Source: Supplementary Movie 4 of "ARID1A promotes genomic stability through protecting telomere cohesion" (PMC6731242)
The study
The authors work with human ovarian clear cell carcinoma lines, with or without the chromatin-remodelling subunit ARID1A, and ask how ARID1A and the cohesin subunit STAG1 relate to chromosome behaviour in mitosis. Cohesin holds sister chromatids together.

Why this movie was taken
It belongs to a set of three comparing RMG1 cells with altered STAG1. By file order this one shows ARID1A wild-type RMG1 cells expressing a short hairpin RNA against STAG1 (shSTAG1); the other two show ARID1A knockout cells given wild-type STAG1 or STAG1 lacking its nuclear localisation sequence. Red is SiR-DNA, a live DNA dye marking nuclei and chromosomes. The methods also mention tubulin-GFP for microtubules, but the frames supplied show only red. Single panel; inverted wide-field fluorescence microscope, 20x objective, 37 °C, 5% CO2. Filming lasted 24 h in total; the part covered by this clip and the frame interval are not stated. The file has 41 frames, about 10 distinct. No clock or scale bar is visible in the supplied frames.

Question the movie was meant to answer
How do the chromosomes behave if a cell divides when STAG1 has been knocked down?

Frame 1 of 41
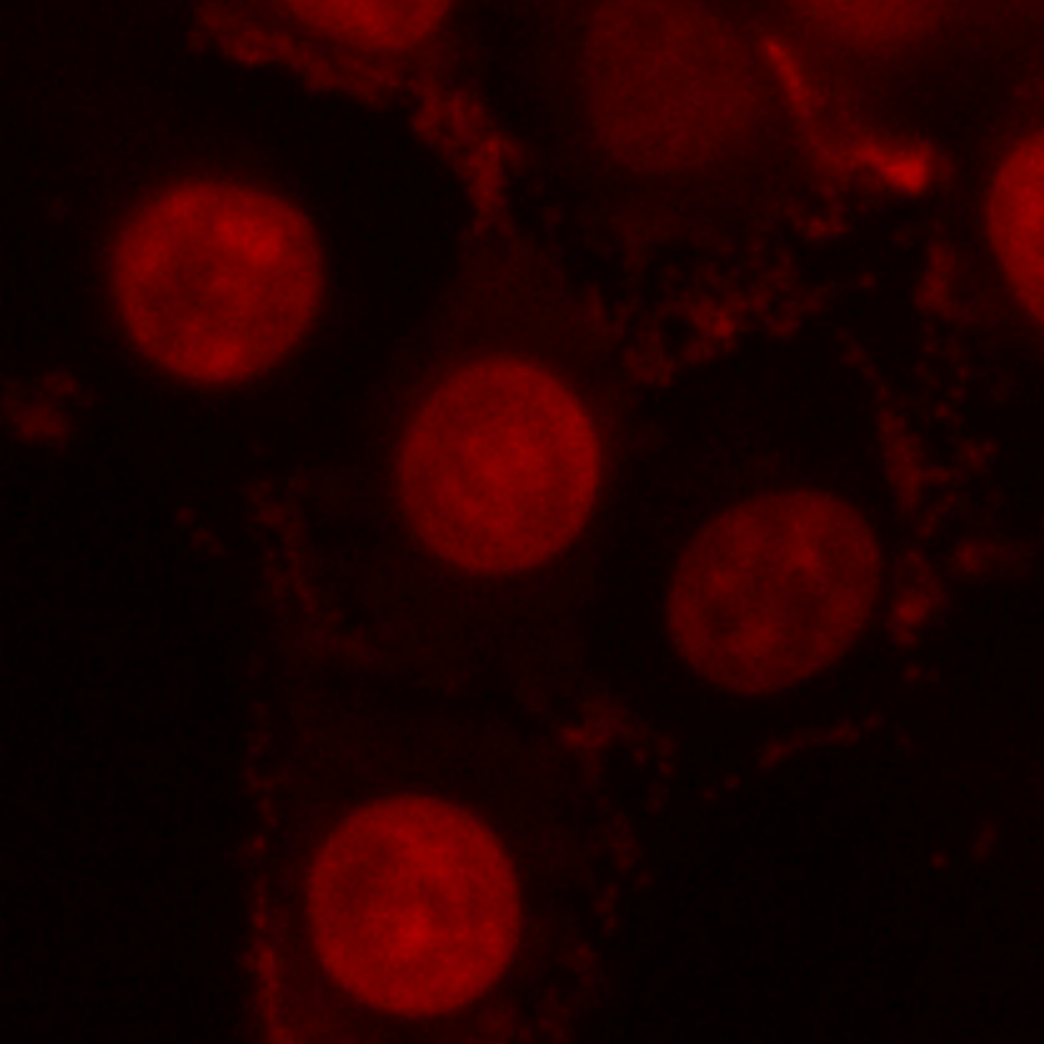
These RMG1 ovarian carcinoma cells are in interphase, with their genomes decondensed inside intact, rounded nuclei. SiR-DNA fills four whole nuclei and several partial ones with smooth-edged signal, and none contains separate chromosomes or a metaphase plate. Most have brighter patches, probably compact heterochromatin, and darker areas that may be nucleoli. The central nucleus is more even and finely grained, which could reflect cell-cycle stage or focus, so it does not yet tell us which cell will divide. No clear micronucleus lies beside the whole nuclei. The patchy signal between cells is probably dye on debris or cell borders rather than chromosomes.

Cohesin is a ring of SMC1, SMC3 and RAD21 bound by either STAG1 or STAG2. It holds sister chromatids together from replication until separase cuts RAD21 at anaphase, so that each pair can attach to opposite spindle poles. In other human cells, STAG1-cohesin matters especially for telomere cohesion and STAG2-cohesin for centromeres. Here ARID1A is intact but STAG1 is knocked down, so the test is whether the remaining cohesin supports clean segregation, or whether chromosomes fail to align, lag, or stay joined as bridges. Microtubules are not visible, so spindle behaviour must be inferred from the DNA.

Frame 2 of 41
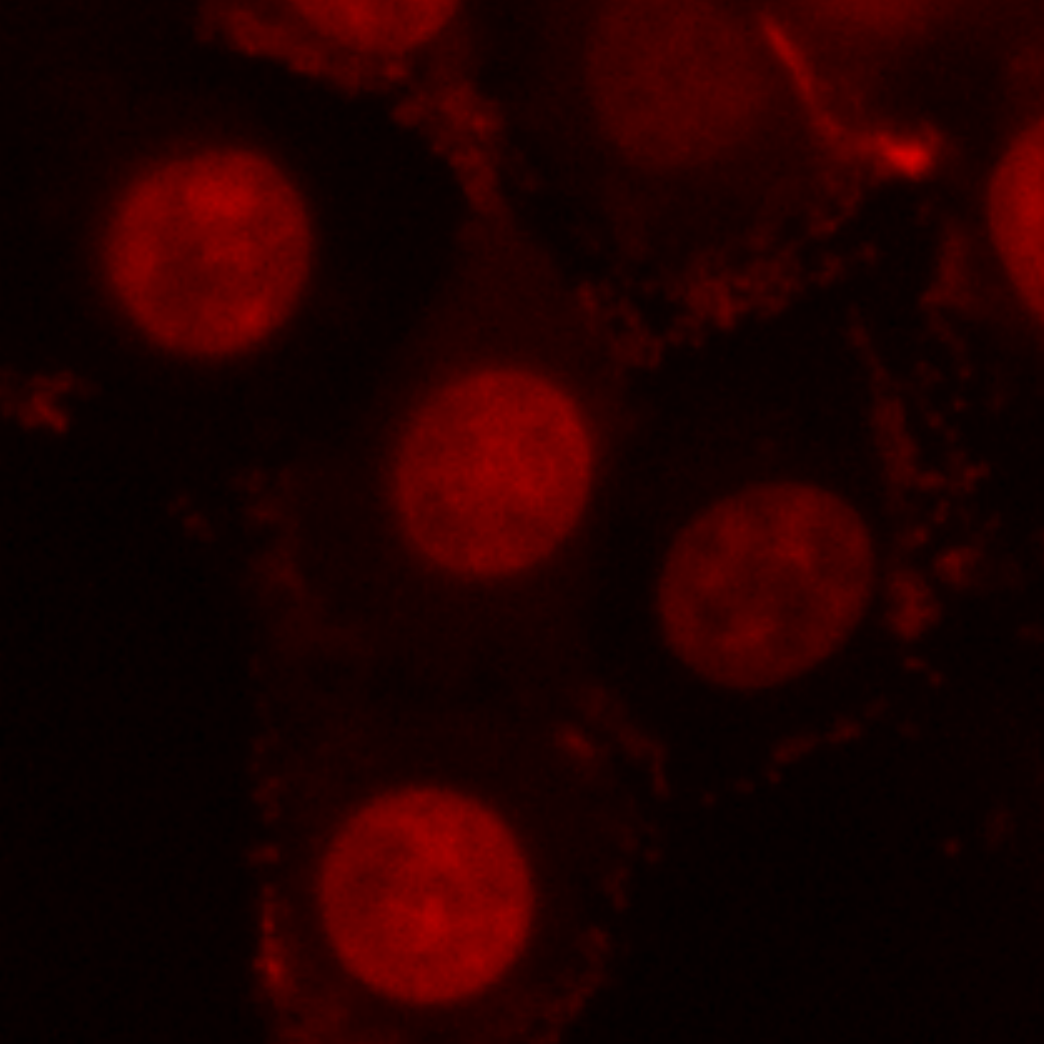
All the cells remain in interphase: every nucleus keeps a smooth, continuous edge, and none shows condensed threads or a metaphase plate. The nuclei have shifted by different amounts and directions, with the upper-left nucleus moving away from the central one, the lowest nucleus moving slightly toward the group's interior, and the central one staying nearly in place. Stage drift alone would carry them together, so the cells are probably repositioning their nuclei, through crawling or through cytoskeletal forces passed to the nuclear envelope by LINC complexes. The upper-left nucleus has also turned by about 25°: its bright chromatin patches keep their arrangement but have swung round together, which a focus change would not produce.

The central nucleus is still the most evenly stained, but it is not clearly more condensed, so prophase cannot be called. STAG1 knockdown has not yet been tested here, because cohesion only comes under spindle tension once a cell enters mitosis.

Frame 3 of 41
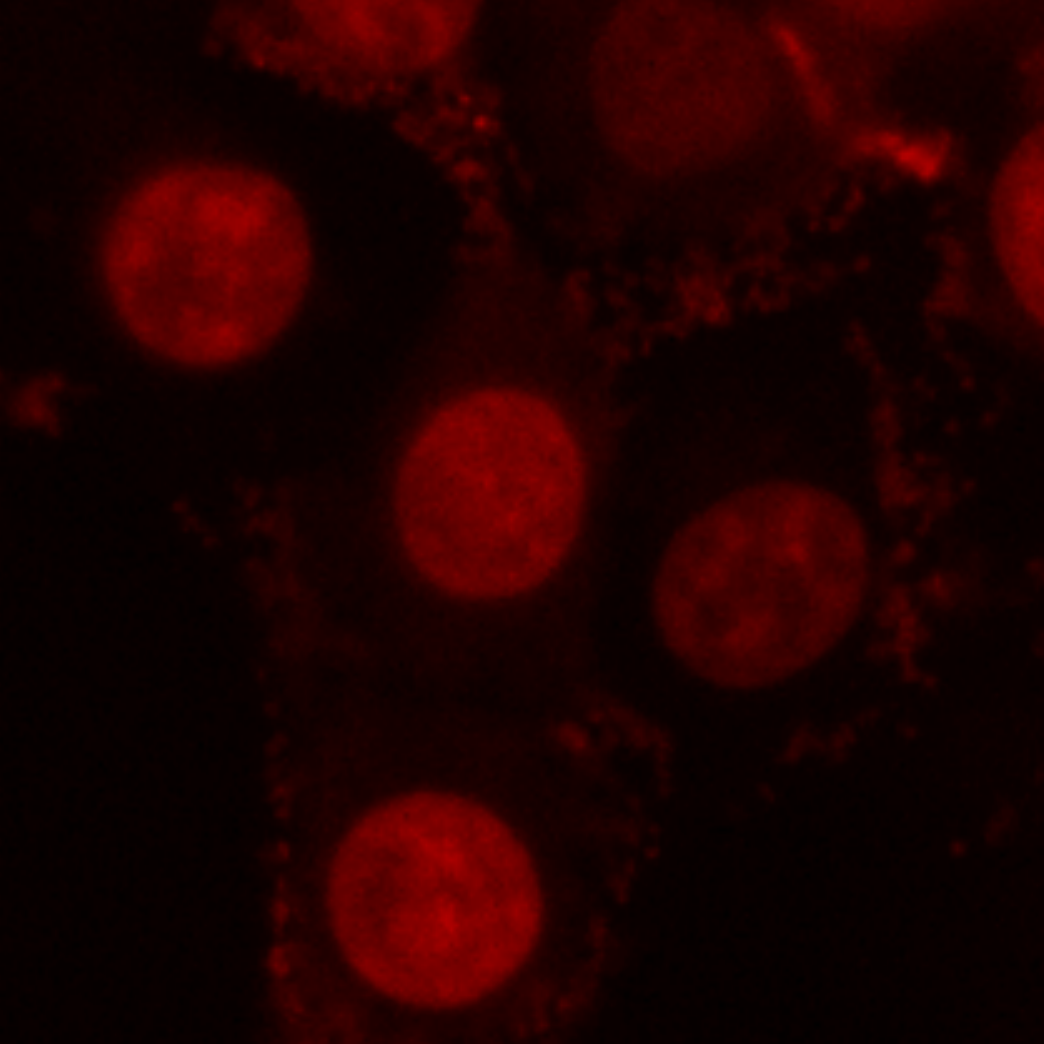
The cells are still in interphase, and none has begun to condense its chromosomes: every nucleus I can follow keeps a continuous, smooth outline. The clearest change is in the central cell, whose nucleus held nearly still before but has now moved about a tenth of a nuclear diameter toward the lowest cell. The upper-left nucleus shifts a little the same way, but the right-hand neighbour barely moves, so stage drift cannot explain the whole shift. Cytoskeletal forces or crawling remain the likely cause. The upper-left nucleus has also swung back by about 15°, undoing most of its recent turn, so its rotation is a rocking rather than a steady spin so far.

The central nucleus keeps its even, finely grained chromatin, while the others retain their coarse patches. That difference has now lasted three frames, so a passing focus change explains it less well. It may reflect late S or G2, but DNA stain texture alone cannot establish the stage. The effect of STAG1 loss on segregation is still untested.

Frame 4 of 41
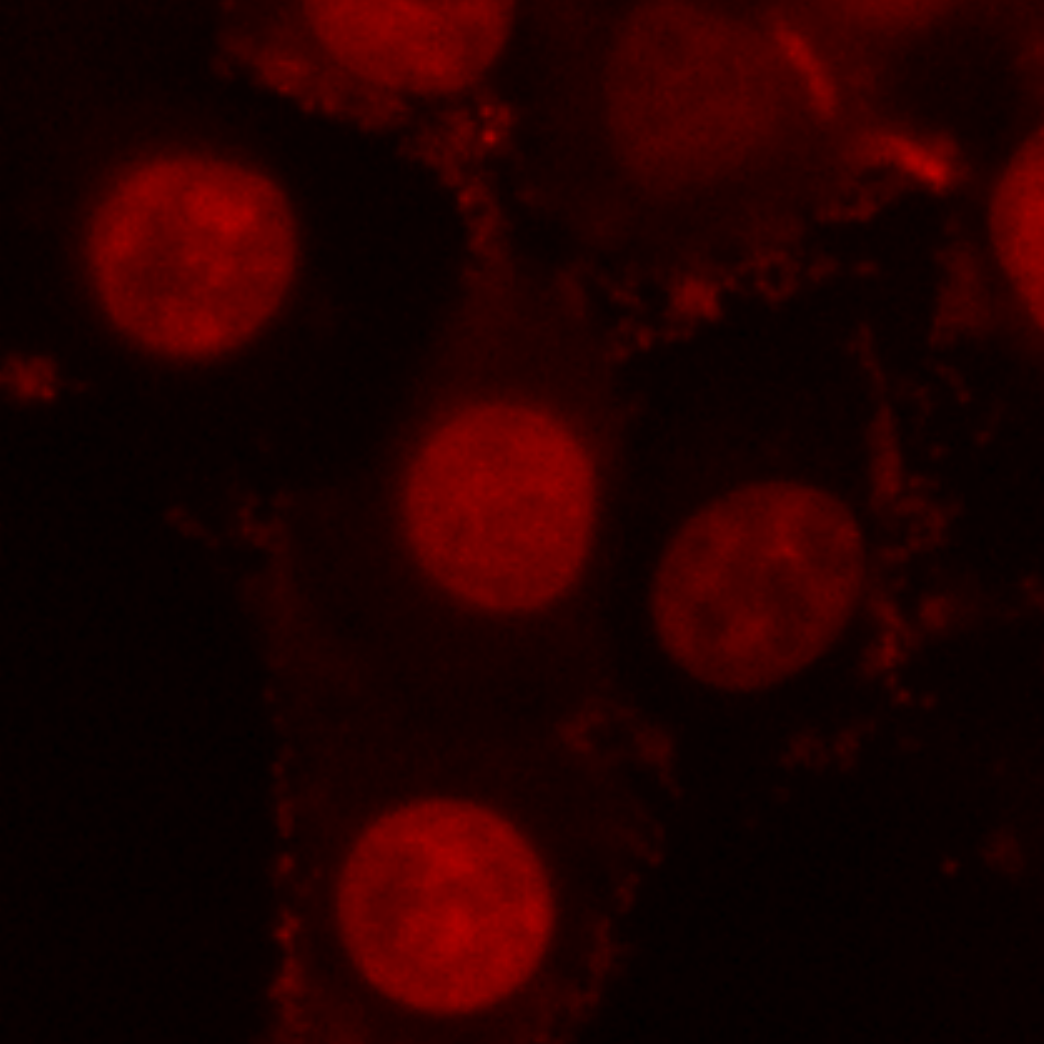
The cells remain in interphase, with every nucleus still smooth-edged and none showing condensed threads. The central and lowest nuclei now shift together, so the distance between them hardly changes, while the upper-left nucleus moves the opposite way and the right-hand neighbour stays almost still. The gap between the central and upper-left cells therefore widens more than in any earlier step, through the cells' own movement, probably by crawling or by cytoskeletal pulling on their nuclei.

The central nucleus has lost some of its fine grain and looks more uniform. Early prophase would be expected to make chromatin coarser and more thread-like, so this does not support condensation having begun. The edge of the same nucleus has blurred as well, while the right-hand and lowest nuclei stay crisp, so the central nucleus has probably changed height on its own. Its even texture still fits late S or G2 without proving it. Sister-chromatid cohesion has yet to be challenged by a spindle, so STAG1 knockdown remains untested.

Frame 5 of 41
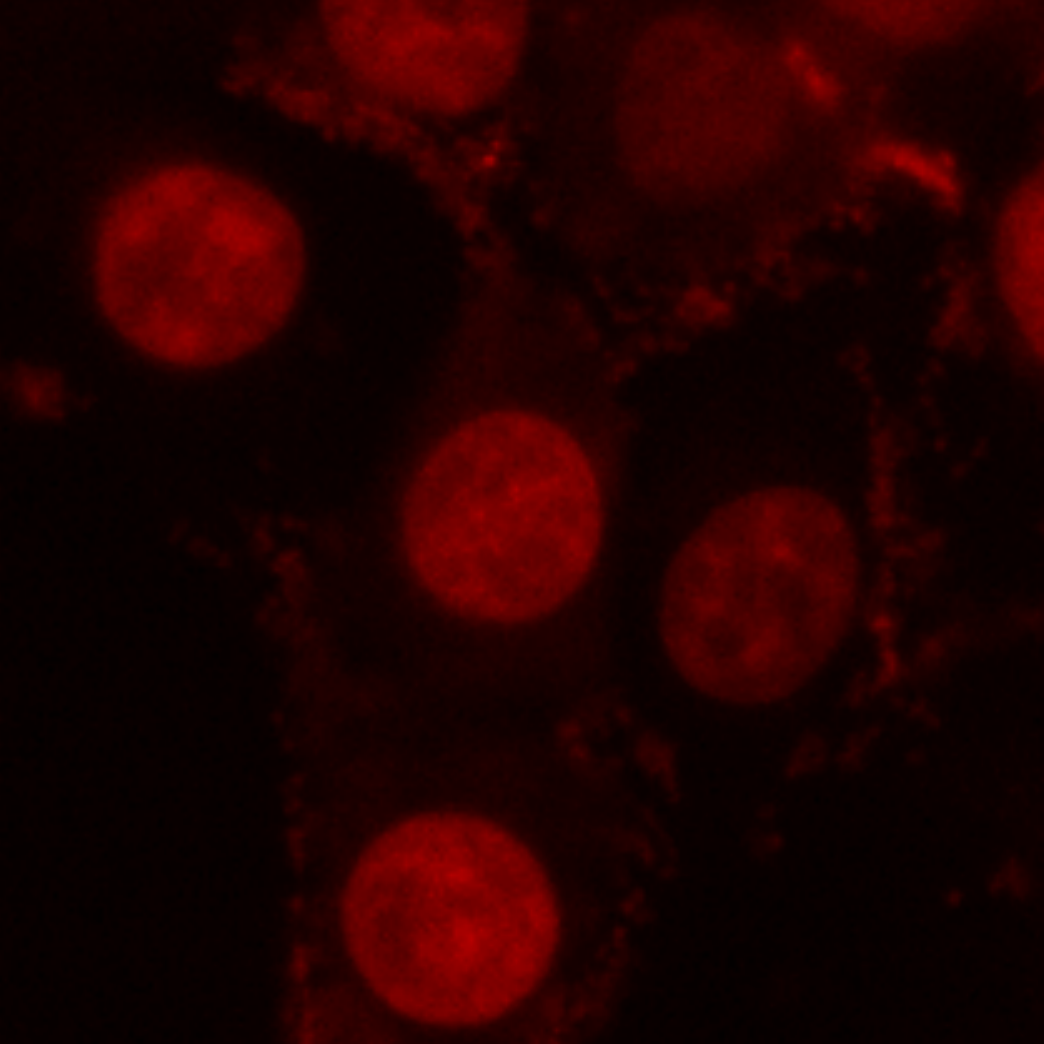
The cells are still in interphase, but the central nucleus now shows more internal structure, with small bright specks and a faint thin streak in chromatin that looked almost uniform one frame ago. This could be the earliest folding of chromosomes by condensin as the cell leaves G2. However, its edge has sharpened at the same time, so a return to better focus is the simpler explanation. Its outline remains smooth and it has not shrunk, so prophase still cannot be called. Continued coarsening into threads would favour condensation.

The other nuclei keep their patchy chromatin, but several turn. The right-hand and lowest nuclei each rotate by roughly 10-15° in one direction and the upper-left nucleus by a similar amount in the other. Stage drift cannot turn nuclei in opposite senses, so forces inside each cell, probably from microtubule motors or actin acting on the nuclear envelope, are doing it. Nearly all nuclei have also shifted in roughly the same direction by similar amounts, so much of that movement may be stage drift. The gap between the central and upper-left cells has stopped widening. No cell has yet put cohesion under spindle tension.

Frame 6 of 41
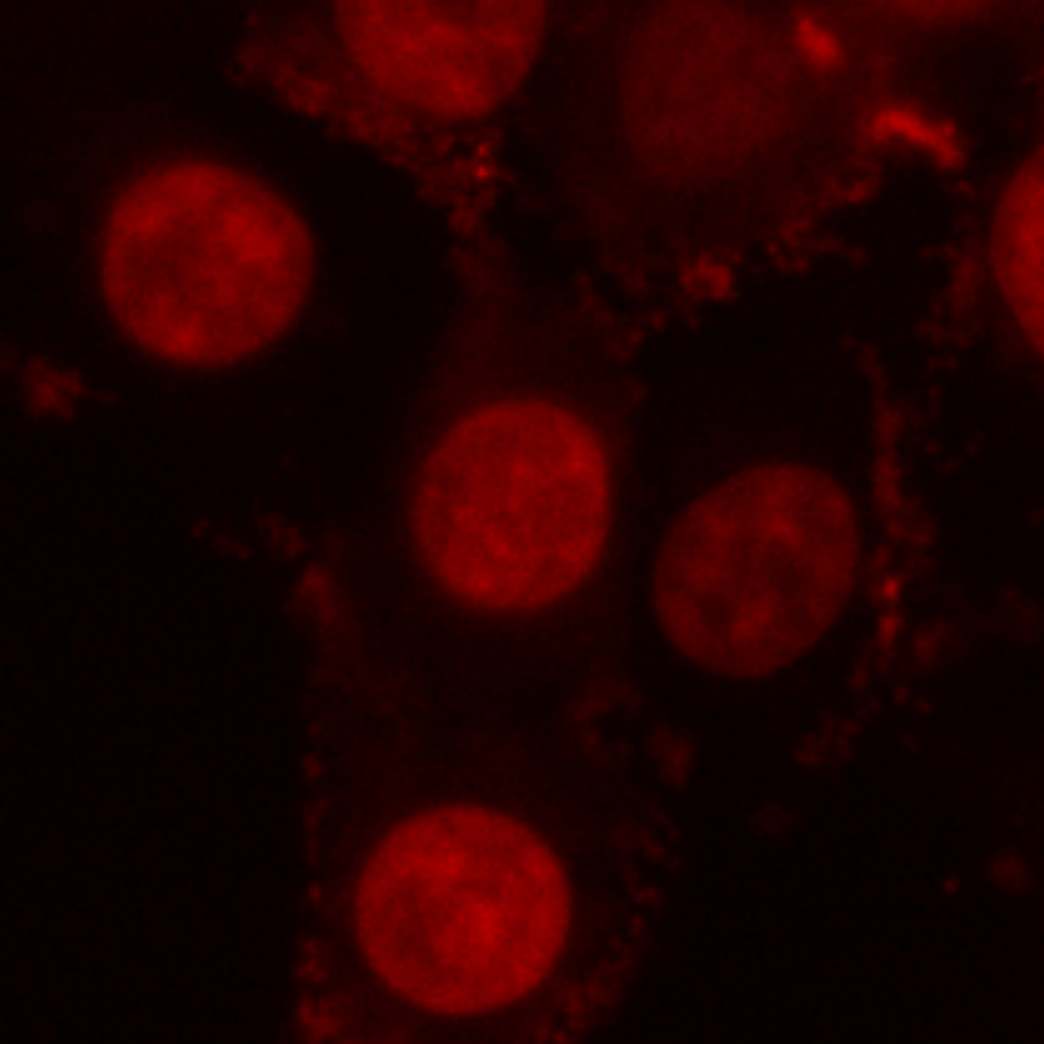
The cells stay in interphase, and the chromatin pattern of the central nucleus has rearranged: the thin streak seen one frame ago is gone, while fine specks remain and brighter patches appear elsewhere. Condensin-driven folding should progress into lasting threads, so this weakens the early-prophase reading and favours a change in height or a tilt that brings a different layer into focus. Its outline is still continuous, though flatter on the side facing the right-hand neighbour, perhaps from a slight turn or cytoskeletal pressure.

The lowest nucleus keeps its pattern of light and dark chromatin but turns by about 20°, faster than before, so it is probably being driven round by cytoskeletal forces on its envelope. The cells are also shifting relative to one another. The right-hand nucleus has moved toward the upper cells, while the upper-left nucleus has barely moved and the lowest has shifted only modestly. Stage drift may contribute, but cannot produce these unequal displacements. The intense rod of dye beside the dim upper nucleus has shortened and thickened over the last two frames into a compact body; it could be dye-coated membrane folding up or a piece of chromatin. No chromosomes have yet tested cohesion without normal STAG1 levels.

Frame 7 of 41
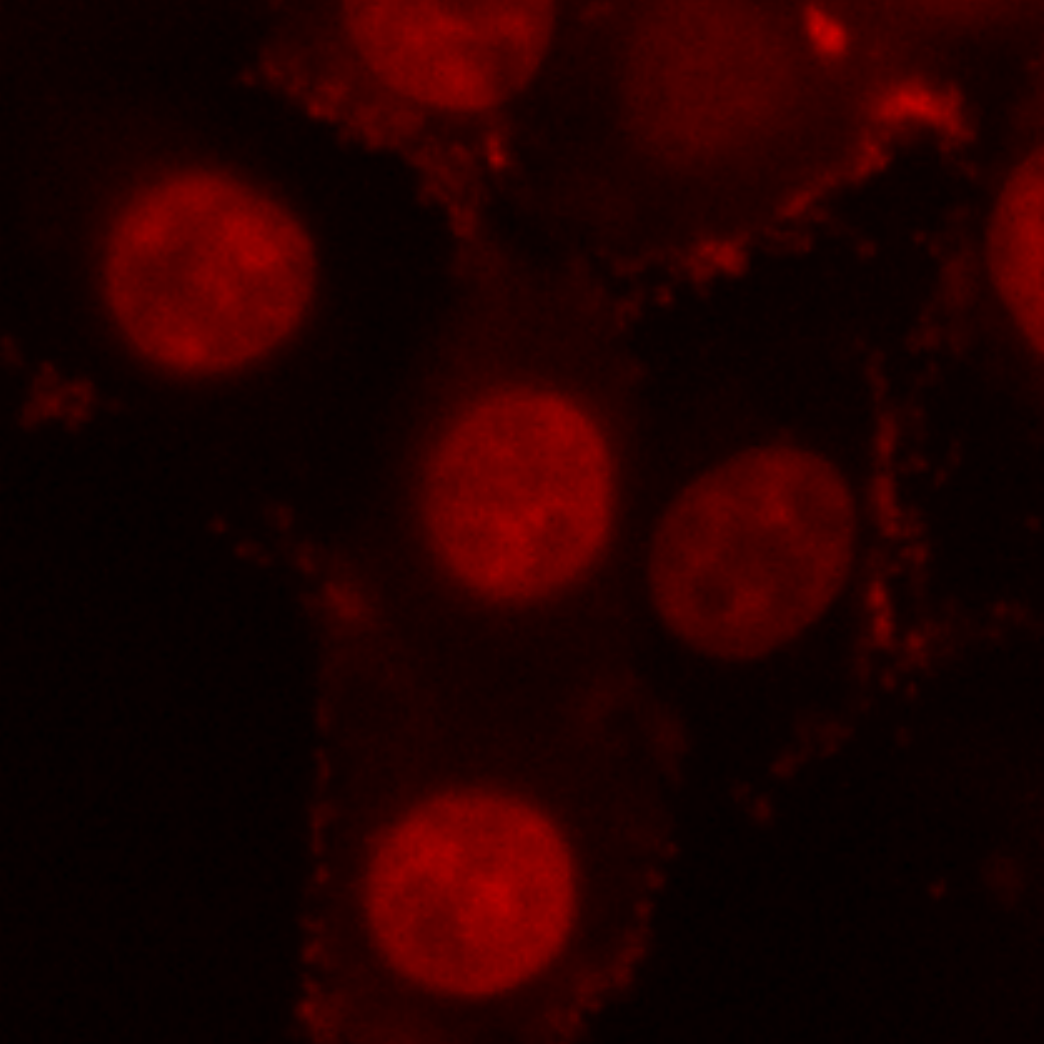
The cells remain in interphase, and both nuclei near the centre show features that fit unfolded chromatin around nucleoli. The right-hand nucleus has a round, dye-poor hole beside a bright patch, clearer now but in the same place since the start. It is probably a nucleolus, where DNA is sparse, bordered by compact heterochromatin. The central nucleus has a smaller dark spot near the side facing it, with brighter chromatin alongside. Nucleoli normally come apart as cells enter mitosis, so the persistent hole argues against prophase in the right-hand cell. The central spot is new and could reflect focus or a slight turn. That nucleus is a little narrower, with no threads and a continuous outline.

The lowest nucleus turns by another 20° or so in the same direction as before, carrying its dark and bright chromatin regions round intact, so this is a sustained rotation rather than a wobble. The central, right-hand and lowest nuclei also shift together toward the upper cells, while the upper-left nucleus moves slightly the other way, so the cells are still repositioning on top of any drift. Patchy signal flanks the lowest cell on both sides, supporting the idea that it marks cell edges. Chromosome segregation after STAG1 knockdown remains untested.

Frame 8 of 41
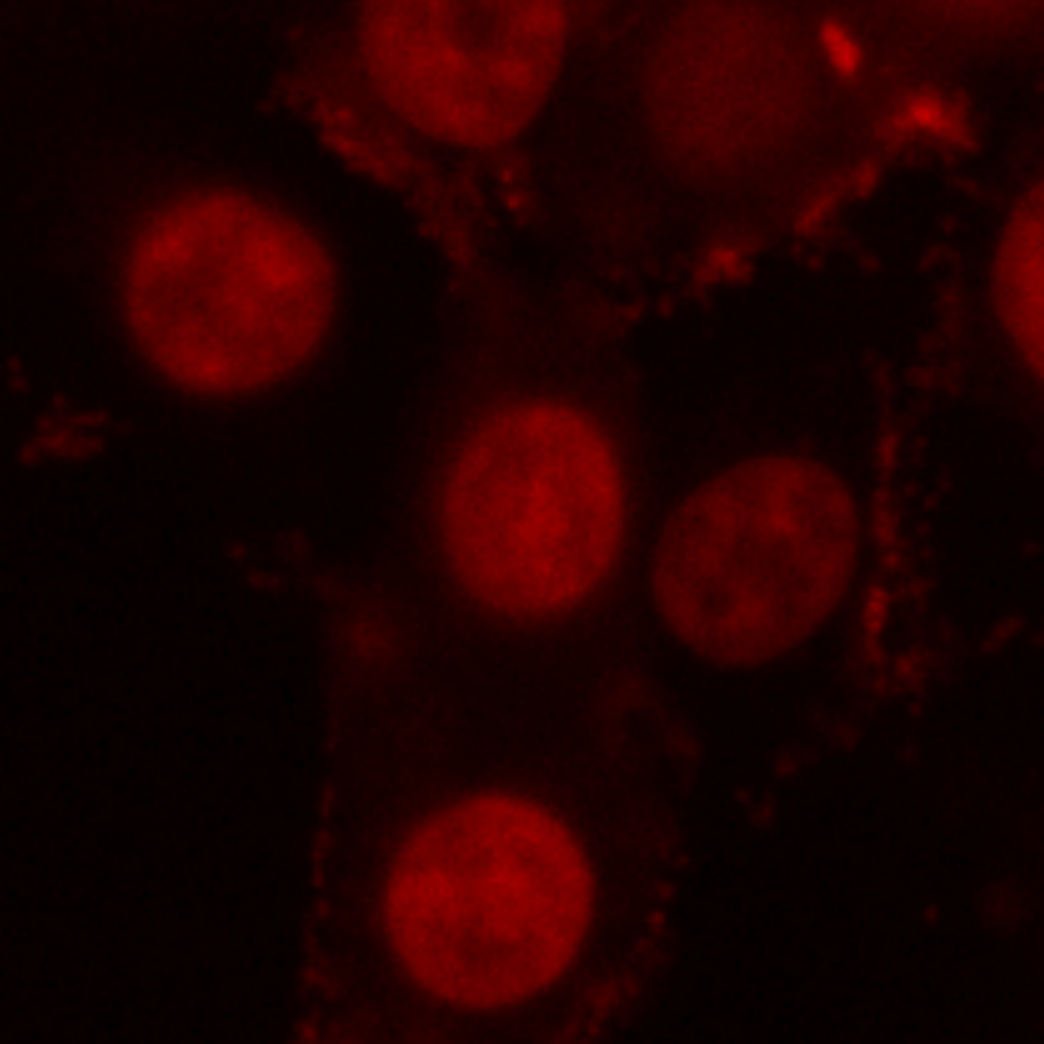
The cells remain in interphase, and the main event is in the lowest cell, whose nucleus swings round by about 40° in one step. Its dark chromatin region, which lay toward one side, now sits at the end facing away from the group, and the rest of the pattern turns with it. Such turning is known in other cultured cells and is usually put down to dynein and actin pulling on the nuclear envelope through LINC complexes; the cause is not visible here.

The group also tightens around the right-hand cell. The upper-left, central, lowest and top nuclei shift broadly together while the right-hand nucleus hardly moves, so its distance to each whole neighbour shortens. Without a fixed landmark I cannot tell whether the others advanced on it or it moved against a shared drift. The upper-left nucleus keeps its pattern of bright patches, so it was carried along with little turning.

The central nucleus has lost the small dark spot seen one frame ago and is slightly narrower. Nucleolar breakdown before mitosis could remove such a spot, but no threads have formed and its edge is blurred, so a focus change or slight turn is likelier. The right-hand nucleus keeps its probable nucleolus, and the top nucleus, now further into view, shows a similar dark area. Cohesion remains untested.

